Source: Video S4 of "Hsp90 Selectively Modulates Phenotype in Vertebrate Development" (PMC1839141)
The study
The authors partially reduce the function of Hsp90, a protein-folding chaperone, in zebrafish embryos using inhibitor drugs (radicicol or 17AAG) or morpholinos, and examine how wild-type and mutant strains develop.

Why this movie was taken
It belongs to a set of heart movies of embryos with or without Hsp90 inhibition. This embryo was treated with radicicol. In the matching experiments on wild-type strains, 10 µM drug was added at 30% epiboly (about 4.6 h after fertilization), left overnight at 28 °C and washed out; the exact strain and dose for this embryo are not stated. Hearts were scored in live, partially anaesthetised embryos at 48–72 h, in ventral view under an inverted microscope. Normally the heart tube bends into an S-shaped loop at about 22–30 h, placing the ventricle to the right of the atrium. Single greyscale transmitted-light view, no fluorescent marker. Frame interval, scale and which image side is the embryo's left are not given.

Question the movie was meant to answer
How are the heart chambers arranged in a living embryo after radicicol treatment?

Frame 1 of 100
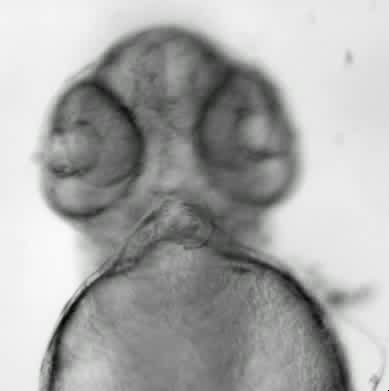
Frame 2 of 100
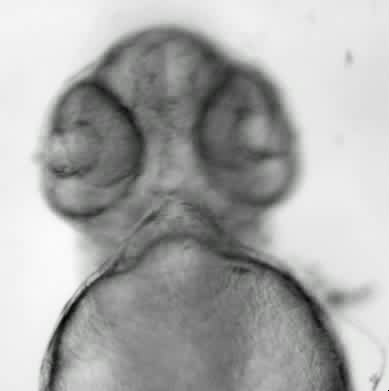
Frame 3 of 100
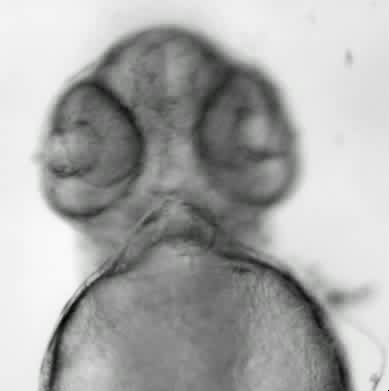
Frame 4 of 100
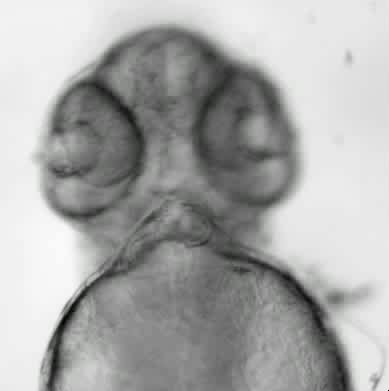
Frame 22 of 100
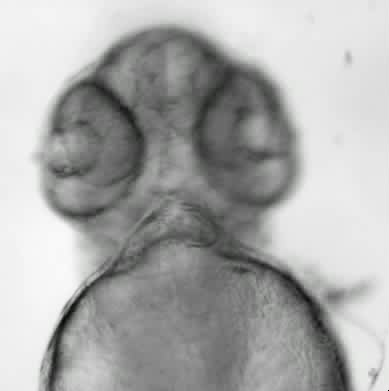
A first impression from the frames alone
Stable one-sided heart arrangement, possibly reversed looping with contraction preserved. Seen: the band always lies on the same yolk flank and the lobe always at or just past the midline on the other side, at every sampled beat phase, while both change reciprocally. Established: the ventricle normally lies right of the atrium, and blood enters the atrium from over the yolk. Inference: if the band is atrium and the ventral view is unmirrored, the ventricle lies on the embryo's left, so laterality may be altered while contraction is largely spared. Chamber identity, image orientation and body tilt are unconfirmed, and a single embryo cannot implicate the drug.

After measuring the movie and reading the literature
Drug-treated fish heart filmed as left-right reversed
In one drug-treated zebrafish embryo the two beating parts of the heart keep the same side-by-side arrangement throughout the movie, and the original authors had already labelled this very movie as a left-right reversed heart, although the picture alone cannot prove which side is left.

What cannot be tested comes first. The movie has no left-right landmark, no chamber marker, no untreated sibling at the same tilt, and about 2.5 frames per beat with unknown timing, so neither image side, chamber identity nor contraction order can be read from it. It is one embryo in one movie.

The normal zebrafish heart loops so that the ventricle lies to the right of the atrium. The first reader saw a rounded lobe at the front of the yolk and a band along one yolk flank, always in the same arrangement, and suspected reversal.

The arrangement is real. Two regions beat: a lobe under the head and a band on the image-left flank. They share one rhythm, absent from eye, yolk and background, and the lobe's edge moves at that rhythm too. The upper part lies to the image right of the lower part in 10 of 10 blocks, and left-flank motion exceeds right-flank motion in 10 of 10. No frames repeat.

Several measurements weaken the reading. The two regions are not true opposites: the lag is about 100-120 degrees and zero-lag correlation -0.25, with correlation ranging from -0.47 to 0.01 when regions are shifted. The centroids are only about 12-17 pixels apart. In a power map without hand-drawn regions, the left-right order holds at one threshold and reverses at another. Head and yolk midlines disagree, showing tilt or bending, and the upper part lies near the head midline (all). A weakly looped heart seen at a tilt is therefore a serious rival.

The sister movies do not decide it: 0 of 5 give a clean test. Normal S2 and reversed S3 are seen from opposite oblique sides; the others are labelled oedematous or unlooped.

The source paper already makes the claim. Video S4 is captioned 'Radicicol-Induced Heterotaxia', and the text reports a few radicicol embryos with abnormal looping without oedema. Figure 1A plots such cases, pooled with non-looping; Figure 8 gives the dose response for 17AAG; the S3 caption says chambers develop normally in 17AAG reversal. I put true reversal in this embryo at about 70%, mostly on the authors' label. Cause, mechanism and pump function are untested here.

One caution: Figure 1N, captioned inverted looping after radicicol, looks by eye like the embryo in Video S5, captioned absence of looping. If so, S4 carries more of the visual case than it appears.

Searches found no other work on Hsp90 and heart sidedness; HDAC inhibition gives a comparable defect in Xenopus. The observation is sound but belongs to the source paper.

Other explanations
1) Weakly looped or near-midline heart made to look sided by tilt: supported by disagreeing midlines and the lobe near the head midline, and non-looping is the other labelled radicicol phenotype (S5, S6); against: the authors' label and two regions with distinct phase; about 0.17. 2) Mirrored image or other viewing face, heart normal: nothing in the pixels excludes it; the authors' label argues against; about 0.08. 3) Chambers misassigned, or band is vein or passively moved yolk: band pulses almost as strongly as the lobe with its own phase, so simple passive motion is less likely; about 0.05. 4) Drift, repeated frames or compression: rejected. Separate from these, a spontaneous reversal unrelated to drug is possible in 1 embryo: Fig 8 has small non-zero untreated bars.

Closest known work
Nearest, opened: PMC1839141, the source paper; same embryo and same conclusion, with population frequencies. What is left as new is only a phase-lag measurement in 1 movie and the probable Fig 1N/S5 caption mismatch, neither a biological finding. PMC8354640 (opened, keyword passages): rightward looping in zebrafish and its defect in tbx5a mutants; different cause. PMC3113753 (opened, keyword passages): HDAC inhibition causes heterotaxia in Xenopus; other target and animal. PMC8230053 (opened, search words found no match): review of zebrafish heart laterality, known to me from its abstract only. PMC7746879 (not opened, abstract only): embryonic HSP90 inhibition and cold tolerance in zebrafish; different trait. Searches returned no other paper on Hsp90 and heart sidedness.

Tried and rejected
Phase-folding to read atrium-before-ventricle order: blurred, and time direction ambiguous at about 2.5 frames per beat. S2 as orientation standard: two out-of-phase regions at about 7.5 frames per beat, but chambers cannot be named independently and tilt differs. S2 against S3: opposite viewing sides. Strict antiphase: rejected. Placing the lobe relative to a body midline: midlines disagree, so no firm side. Largest-component power map: order depends on threshold.

